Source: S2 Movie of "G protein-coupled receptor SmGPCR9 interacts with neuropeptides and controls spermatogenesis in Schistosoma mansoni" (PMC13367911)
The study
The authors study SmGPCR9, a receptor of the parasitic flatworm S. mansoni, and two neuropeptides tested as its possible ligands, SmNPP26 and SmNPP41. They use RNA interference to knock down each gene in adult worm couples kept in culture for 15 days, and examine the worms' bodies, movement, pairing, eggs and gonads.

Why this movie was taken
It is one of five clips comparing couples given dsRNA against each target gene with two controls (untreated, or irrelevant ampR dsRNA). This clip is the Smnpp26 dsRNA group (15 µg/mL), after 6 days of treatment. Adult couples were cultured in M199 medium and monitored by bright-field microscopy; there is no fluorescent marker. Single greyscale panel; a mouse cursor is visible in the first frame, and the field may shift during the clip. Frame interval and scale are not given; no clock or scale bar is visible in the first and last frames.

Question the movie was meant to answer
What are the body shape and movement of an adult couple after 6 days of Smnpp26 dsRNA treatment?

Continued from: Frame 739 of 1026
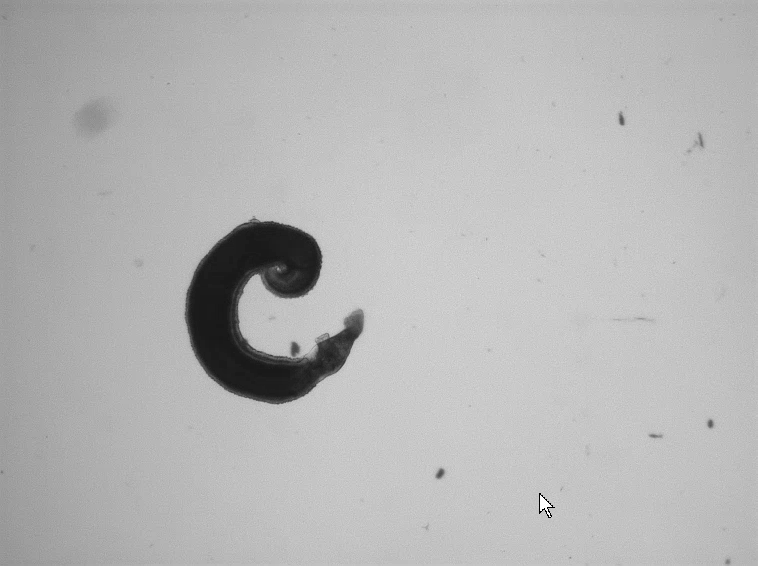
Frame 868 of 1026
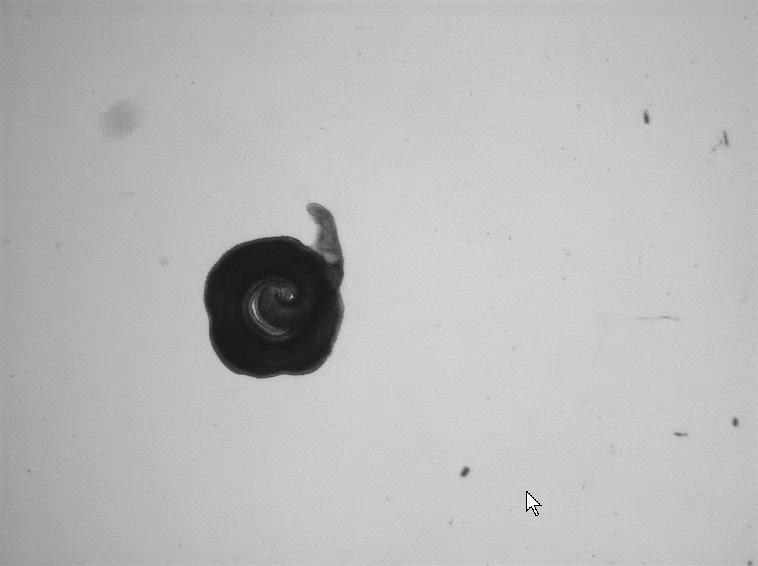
The first male winds himself into a compact, multi-turn coil, his most complete closure so far. His forebody first extends outward with the ventral sucker raised as a cup. The front trunk then folds ventrally until the forebody base meets the tail, briefly making an angular loop, before the tail winds inside the ring and the gap narrows to a crescent. Longitudinal muscle, mainly ventral, probably contracts along almost his whole length. His dorsal edge becomes scalloped, as uneven contraction along the trunk would bunch up the wall. His trunk, like the second male's, is therefore not confined to the C.

Meanwhile the forebody stays independent: it lengthens into a pale shaft, swings round the coil, then hooks its head ventrally and shortens. The tail roll disappears during the angular phase, probably by turning out of view, and reappears with more turns visible. The sucker is lost at the contact point, so grip on his own body cannot be excluded. No reopening or separate female is seen, leaving his pairing unconfirmed.

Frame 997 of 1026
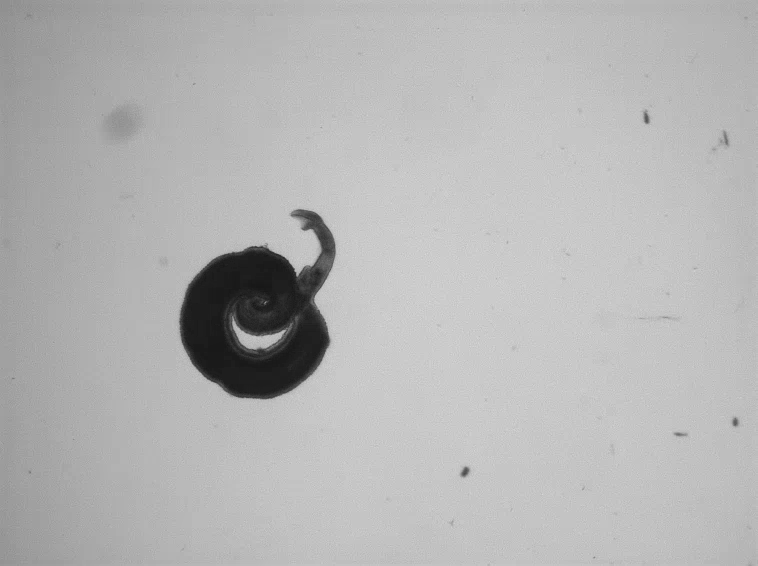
The first male reopens and re-forms his coil repeatedly, so even his tightest closure is not a locked contracture under Smnpp26 dsRNA. The front trunk first peels slightly away from the tail turns, closes again, then swings out into a broad open hook before bending back to overlap the coil. Ventral longitudinal muscle probably relaxes and recontracts, with dorsal muscle or elastic recoil helping the opening. His scalloped dorsal edge smooths as the trunk opens, consistent with transient bunching. The inner tail turns stay wound even at the widest opening, so tail and front trunk are again partly independent.

The forebody alternates between straight extension and a ventrally hooked head, where the oral sucker shows an open rim in profile. The ventral sucker reappears as a stalked cup and leaves the tail freely, so any hold on his own body was not lasting.

The surrounding particles stay still, and he shifts only slightly without crawling. The wider opening still reveals no separate female, so his pairing remains unconfirmed.

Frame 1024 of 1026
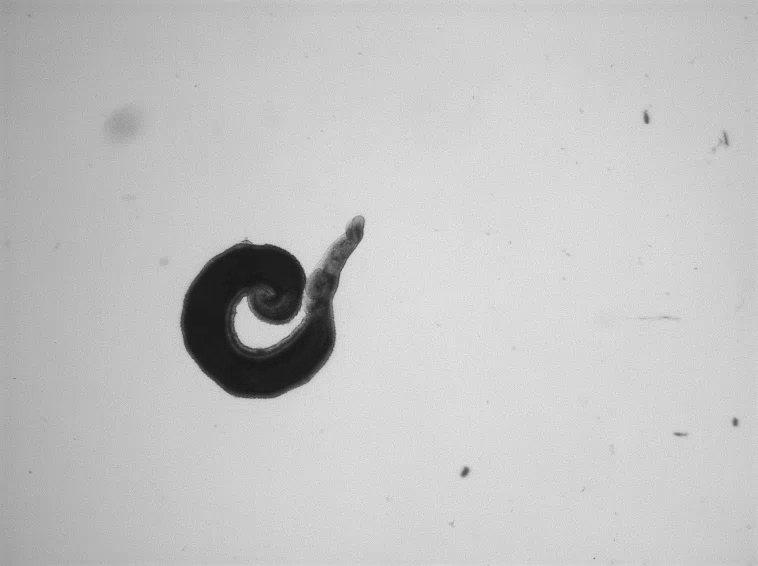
The first male releases his coil once more and returns to an open C, so his ventral flexion is reversible to the end of the clip. His ventrally hooked forebody first overlaps the tail slightly more, then unbends into a thin shaft leaning over the coil. It next swings outward, shortening and thickening on the way, and finally lengthens again as the front trunk pulls clear of the tail. Relaxing ventral longitudinal muscle, with dorsal contraction or recoil, probably drives the swing, and circular muscle the re-extension. The crescent gap widens gradually, but full separation comes quickly at the end, when the corner on his dorsal edge also smooths out. The tail roll loosens modestly, yet its tip stays curled.

The ventral sucker, hidden during the overlap, is probably the low lobe at the forebody base; it holds nothing now. He makes no headway, and no female appears. Motility clearly persists under Smnpp26 dsRNA, but whether its amount or the curling is altered needs the control clips.

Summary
A schistosome has no rigid skeleton, so its muscles work against incompressible tissue: circular muscle probably lengthens the body, longitudinal muscle shortens it, and one-sided contraction bends it. Under Smnpp26 dsRNA the first male began as a ventrally bent C with a rolled tail (frame 1). He then made repeated strokes, his forebody alternating between rod and stub (1–316) and once folding dorsally (about 270–285). A second, bumpy-backed male, in view from about frame 211, wound and unwound his tail (223–298), folded his forebody dorsally (316–373), and closed his trunk into a ring and reopened it (373–430). A pale nub, probably a female's head tip, showed behind his ventral sucker from about 231 and again near 340–373; it then emerged as a slender process from about 530 and roughly doubled its length between 559 and 670. The first male, fully back in view by 700, opened and closed his C, wound into a multi-turn coil (739–868), then partly reopened and re-formed it (868–997) and released it again by 1024. Ventral flexion was therefore strong but reversible. Neither animal visibly gripped a substrate or crawled; the large displacements were field shifts.

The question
Largely answered. At day 6 both males are strongly curled ventrally with a hooked or rolled tail (frames 1, 298, 715), and move actively throughout. Their forebodies extend, shorten and bend both ways, and their trunks open and close (compare 655, 715 and 1024), so they are neither paralysed nor locked in contracture. Movement is bending in place. The curl looks abnormal beside the control clips: in sampled frames the ampR and untreated couples hold long, straight to gently arched or loosely bent bodies, without rolled tails. Body midlines turn through roughly 240–410° here, against about 50–65° in an ampR couple and about 205° in an untreated one whose forebody was sharply bent. The second animal is very probably a couple; pairing in the first is unconfirmed. With two animals, few control couples and no time scale, the contrast is clear in posture but not tested statistically, motility rate cannot be compared, and transcript depletion is not shown here.

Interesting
First, the sampled Smgpcr9 and Smnpp41 clips also show extended or simply arched couples without rolled tails. If SmNPP26 acted on posture only through SmGPCR9, both knockdowns should curl the worms. Incomplete knockdown is one explanation; another receptor is a second, since SmNPP26 also interacted with SmGPCR20 in a yeast assay [PMC10783048]. That earlier study saw no motility effect of Smnpp26 knockdown, alone or combined with Smgpcr20, so the curl is not a settled phenotype. I am confident about the contrast in these clips, not its cause. Scoring curl blind in many couples, with transcript levels and double knockdowns, would test it.

Second, the first male's tail roll often stays wound while his forebody probes, and its inner turns stay wound even as his trunk swings open (868–997). Tail and forebody may have separate motor control. The pattern is clear in this male, but the second's tail was freer. Tracking regional curvature in many worms, with mapping of SmNPP26 and SmGPCR9 expression along the nerve cords, would test it.

Third, the second male's concave-side bulge is a strap with a nearly clear gap behind it (275–291), and may be a loop of the female whose head probably emerges in front. A female loop hangs out of the canal in one untreated couple too, so this need not reflect the knockdown. My confidence is high for the head, moderate for the loop. Separating the couple, or confocal imaging of a stained whole mount, would show continuity.

